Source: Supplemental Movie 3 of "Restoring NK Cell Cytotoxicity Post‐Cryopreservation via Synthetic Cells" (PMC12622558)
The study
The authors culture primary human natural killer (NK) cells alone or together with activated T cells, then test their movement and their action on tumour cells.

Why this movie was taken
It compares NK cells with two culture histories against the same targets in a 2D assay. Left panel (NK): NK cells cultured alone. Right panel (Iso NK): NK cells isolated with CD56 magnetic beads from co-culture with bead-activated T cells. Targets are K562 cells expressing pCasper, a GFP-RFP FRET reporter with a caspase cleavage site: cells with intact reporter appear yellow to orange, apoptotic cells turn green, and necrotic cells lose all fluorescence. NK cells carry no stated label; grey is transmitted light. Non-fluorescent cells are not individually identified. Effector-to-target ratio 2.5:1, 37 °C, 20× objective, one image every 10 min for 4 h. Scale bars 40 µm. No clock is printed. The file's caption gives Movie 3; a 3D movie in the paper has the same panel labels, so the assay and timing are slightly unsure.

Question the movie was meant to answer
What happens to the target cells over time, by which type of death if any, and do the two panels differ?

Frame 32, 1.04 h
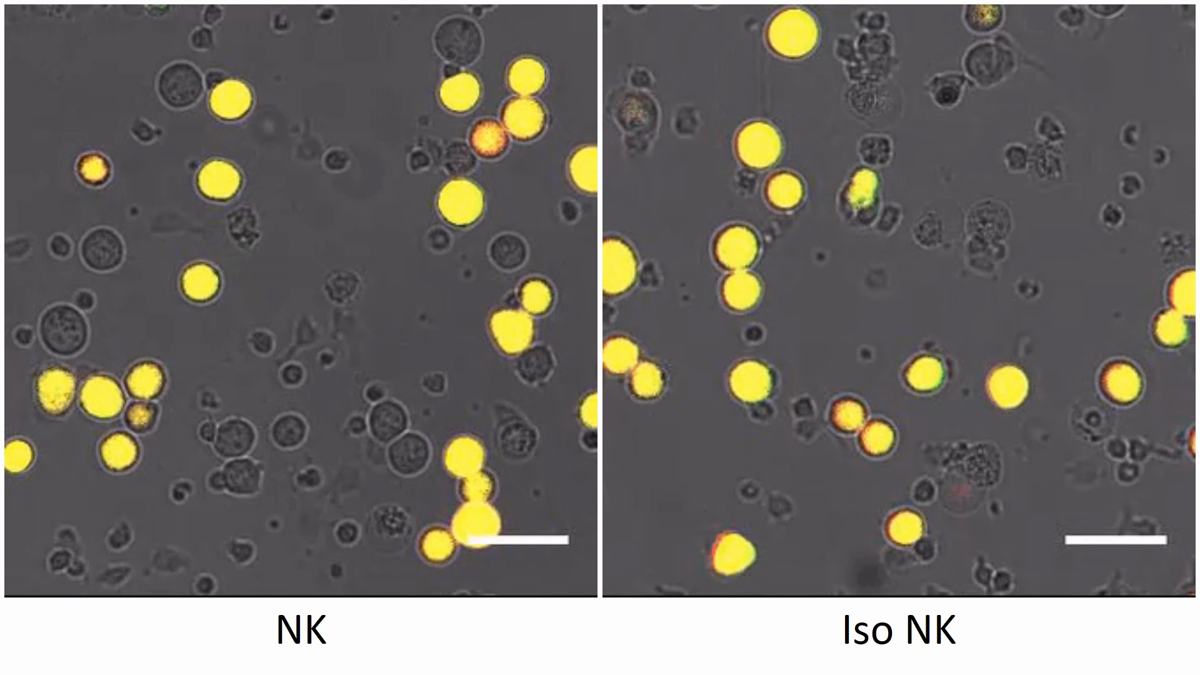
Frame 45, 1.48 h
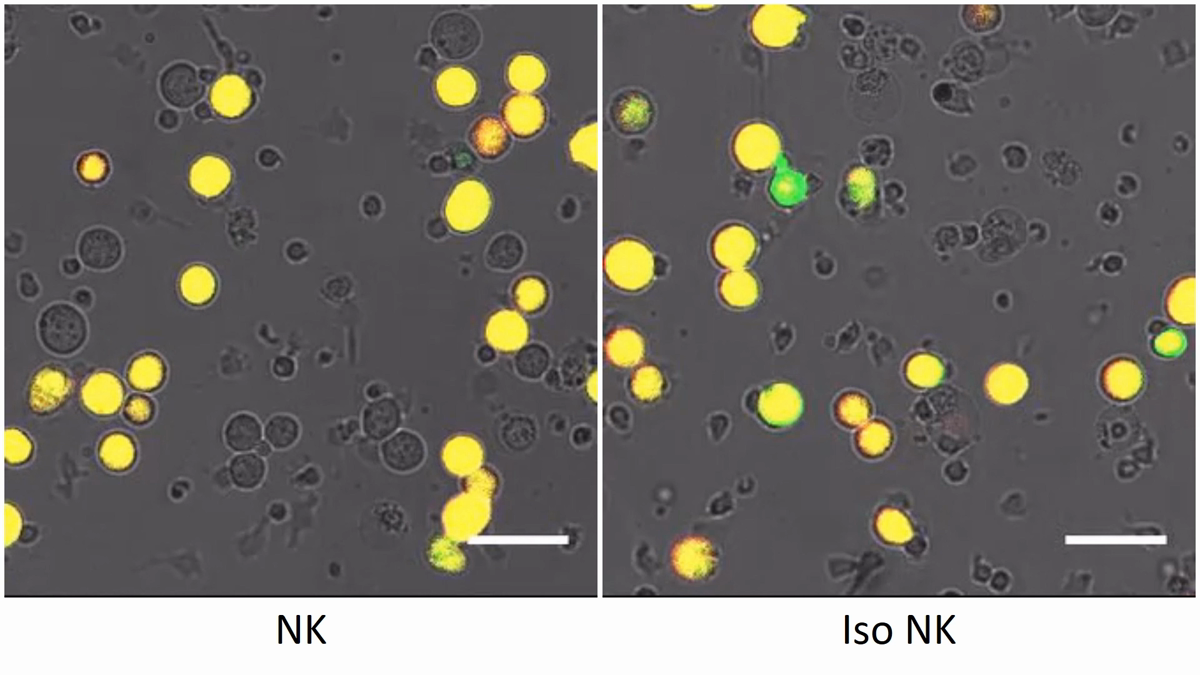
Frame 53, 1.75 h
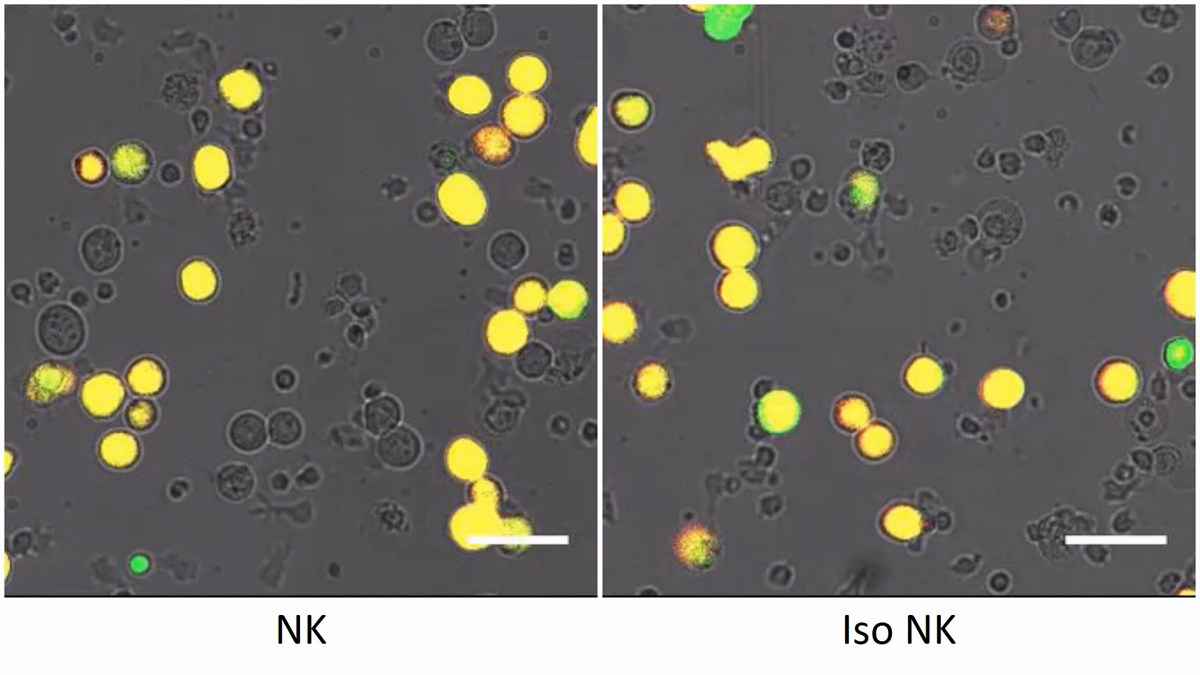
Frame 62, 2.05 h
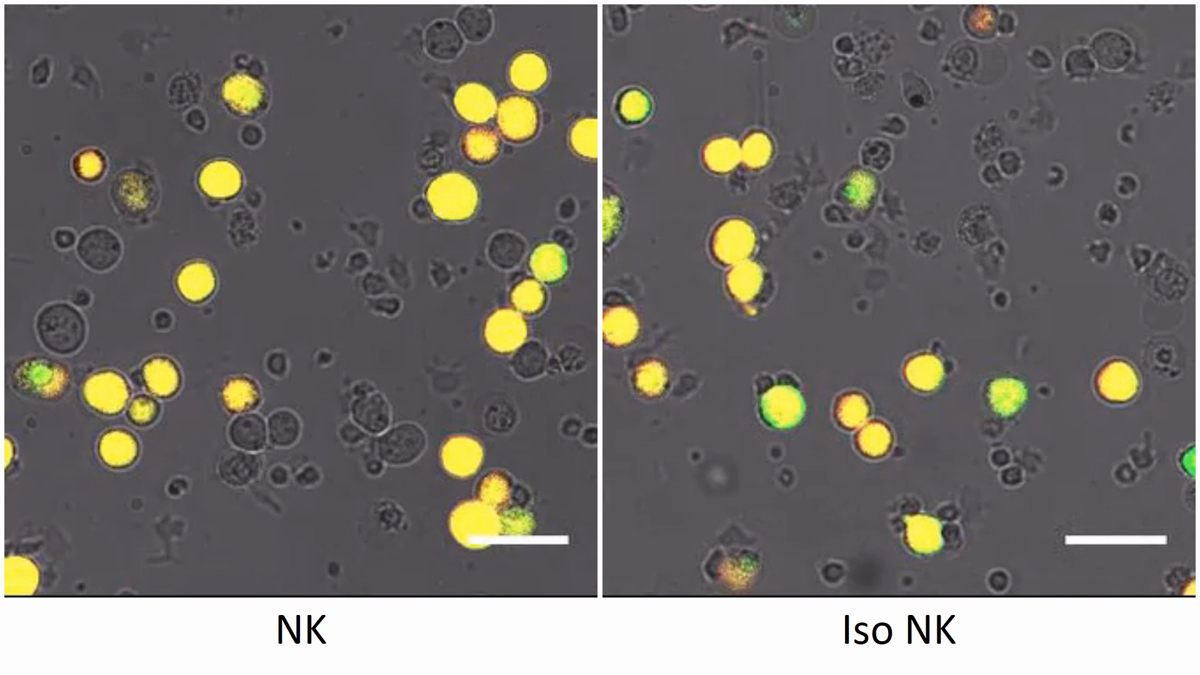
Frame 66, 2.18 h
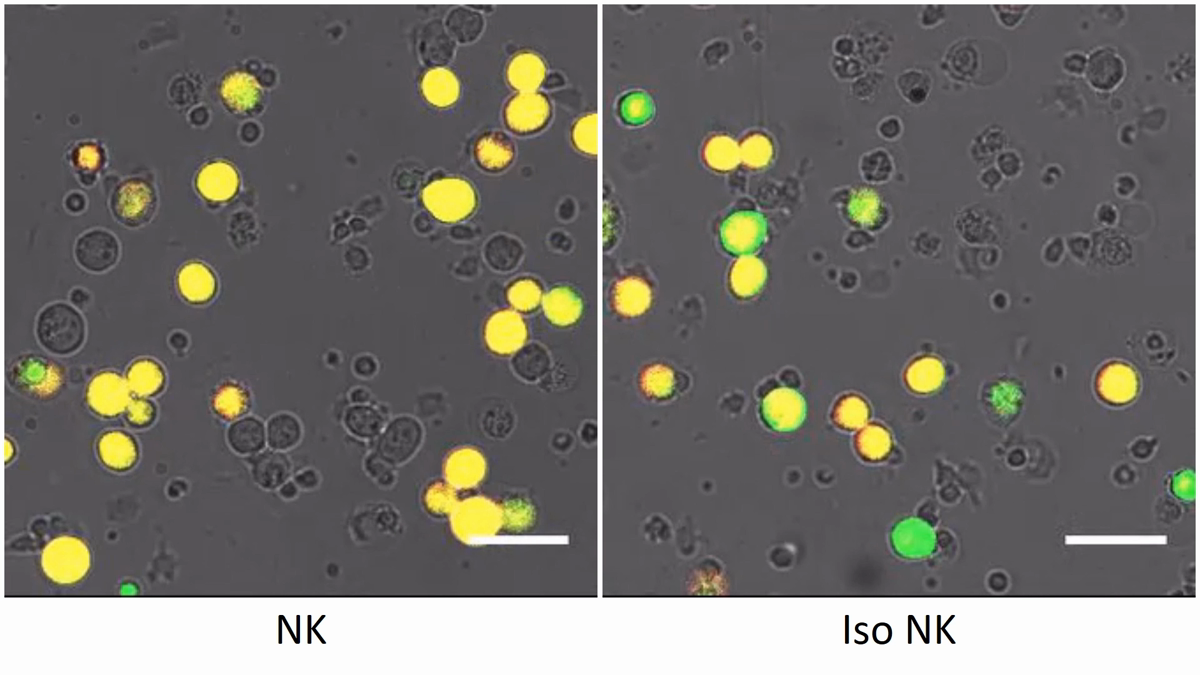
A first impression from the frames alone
The time from caspase cleavage to membrane failure seems to lengthen as the Iso NK assay proceeds. Seen: targets that turn GFP-dominant early empty quickly. The cell under the small-cell cluster empties at about 0.8-1.04 h, the smaller cell of the upper pair at 1.48-1.75 h, and the cell right of centre at 2.05-2.35 h. Most that turn from 2.18 h on (vertical pair's larger cell, upper-left cell, central-pair cell, isolated right-hand cell) stay bright to the last image, for roughly 0.8 to 1.8 h. Established: NK cells can kill fast through perforin and granzyme or more slowly through death receptors, and a shift toward death receptors in later kills has been reported in other NK assays. Inference: perforin may run down, or the later kills may use another trigger. Exceptions are the far-edge cell, which turns early and stays bright, and the apparent lysis near 2.5 h. Late cells are also watched for less time.

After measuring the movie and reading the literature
Later-dying tumour cells seem to leak later
In one small field, 4 of 7 tumour cells that began dying early emptied within about 20 minutes while none of 6 that began later was clearly seen to empty, but half of those 6 were followed for an hour or less, several tracks are doubtful, and a companion 3D movie does not show the trend.

The reporter turns green when caspases cut it and, by the paper's definition, goes dark when the membrane fails. Does the green-to-dark interval lengthen as the assay proceeds? No cause could be tested, and the only other testable movie does not repeat the trend.

The clock needs correcting. The movie holds 25 distinct images ten minutes apart, the last frozen from frame 104 to 120; the paper's labelled stills match. Late observation times are therefore shorter than the reader thought: the isolated right-hand cell was watched for 30 minutes, not 0.8 h.

On this clock a contrast remains. Of 7 scored Iso NK targets first changing by 140 minutes, 4 empty within about 20 minutes, 1 persists for at least 170, and 2 cannot be resolved. Of 6 turning green from 150 minutes, none is clearly seen to empty, but only 3 were followed for 80 minutes or more. With unfinished tracks censored, a permutation test gives p=0.005 for a reader-like set and p=0.03-0.05 with three exceptions added. It is post hoc, on 10-13 hand-picked cells from one field.

More evidence cuts against a progressive change. The upper-left late cell may already be altered at image 1, and a faint green remnant may be the bottom late cell after emptying; neither was recoded in the test. The last fast loss and the first persisters begin one image apart. Two yellow neighbours rupture at 160-180 minutes, and necrosis in the paper's count rises to the end, so rapid lysis has not stopped. In the 3D movie, later onset goes with a shorter green period (rho=-0.69, n=14), although a common clearing wave partly forces that. In the NK panel early changes are not followed by quick emptying.

Perforin supply and death receptors are untested. NK cells are unlabelled and their histories unknown. Four of 6 late cells turn fully green in 10-20 minutes, which does not suggest a gradual signal, but sampling is coarse.

The nearest paper opened already describes simultaneous fast and slow NK kills; another puts caspase activity about ten minutes before death; a third reports the serial-killer switch second-hand. Only the dependence on onset time would be new, and it is not established.

Most likely this is ordinary variation between rapid secondary necrosis and stable apoptosis, with a time trend produced mainly by few cells and unequal follow-up. Many fields, a membrane-impermeant dye and longer follow-up would settle it.

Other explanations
1. Perforin run-down (about 5%, untested). For: the 4 clear fast losses are early; the text reports moderately lower perforin/granzyme B in co-cultured NK cells. Against: 2 rupturing cells at 160-180 min; Fig. 1g necrosis still climbs from roughly 20% at 140 min to roughly 36% at 240 min by eye; a changeover within 10 min is abrupt for a population.
2. Switch to death receptors (about 5%, untested). For: the switch in serial killers is in print. Against: no killer was followed, so nothing shows that late kills were repeat kills; 4 of 6 late cells (upper-left, bottom, central-pair, right-hand) turn fully green in 10-20 min, whereas FasL signalling is described as gradual. The large cell of the vertical pair may take up to 30 min (merged with its neighbour). Ten-minute sampling makes this weak evidence.
3. Follow-up, track loss and display as the main cause (about 20%). For: frozen last image, 3 of 6 late cells followed <=60 min, ambiguous tracks, saturated colours that hide partial loss. Against: 3 of 6 late cells really outlast the early losses.
4. Local NK crowding: more hits could speed leakage. NK cells are unlabelled; not counted, untested.

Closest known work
PMC5216932 (Zhu 2016, opened by keyword), nearest: primary human NK cells kill by rapid granule-triggered and slow FasL/caspase-8 death at the same time, with large cell-to-cell variation. Same: fast and slow deaths mixed in one assay. Differs: adherent U-2 OS targets and other reporters. Left as new: only the dependence of the caspase-to-loss delay on onset time in the assay, which is not established here.
PMC6092488 (Liesche 2018, opened by keyword): caspase-3 onset about 10 min before death in HeLa. Same: short delay, like the 4 fast cells. Differs: no trend with assay time in the passages read.
PMC12064871 (Niemann 2025, opened by keyword): states that serial killers use granzyme/perforin first, then death receptors, citing Prager 2019, which could not be opened (PMC6719417). Differs: needs individual NK histories.
PMC10533871 (title and abstract only): lytic molecule control limits serial killing in gamma-delta T cells. A lead only.
PMC5253725 (title and abstract only): secondary necrosis of apoptotic cells complicates such assays.

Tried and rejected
Automatic green-dominant segmentation finds the obvious green cells but merges touching cells and misses dim ones, so tracks were curated by eye. The edge cell was coded both ways and the left-centre cell as lysed or censored. Doubts over the upper-left and bottom cells were not coded. Movie 5 used 14 of 15 hand-set windows (one dropped for almost no signal); nearly all targets clear in one wave, so a negative correlation is partly built in and only shows that lengthening does not repeat. NK panel: described, no survival test (few bright green events, much dim signal). It holds one early-turning cell gone by about image 19 after >=60 min, and others fading slowly.

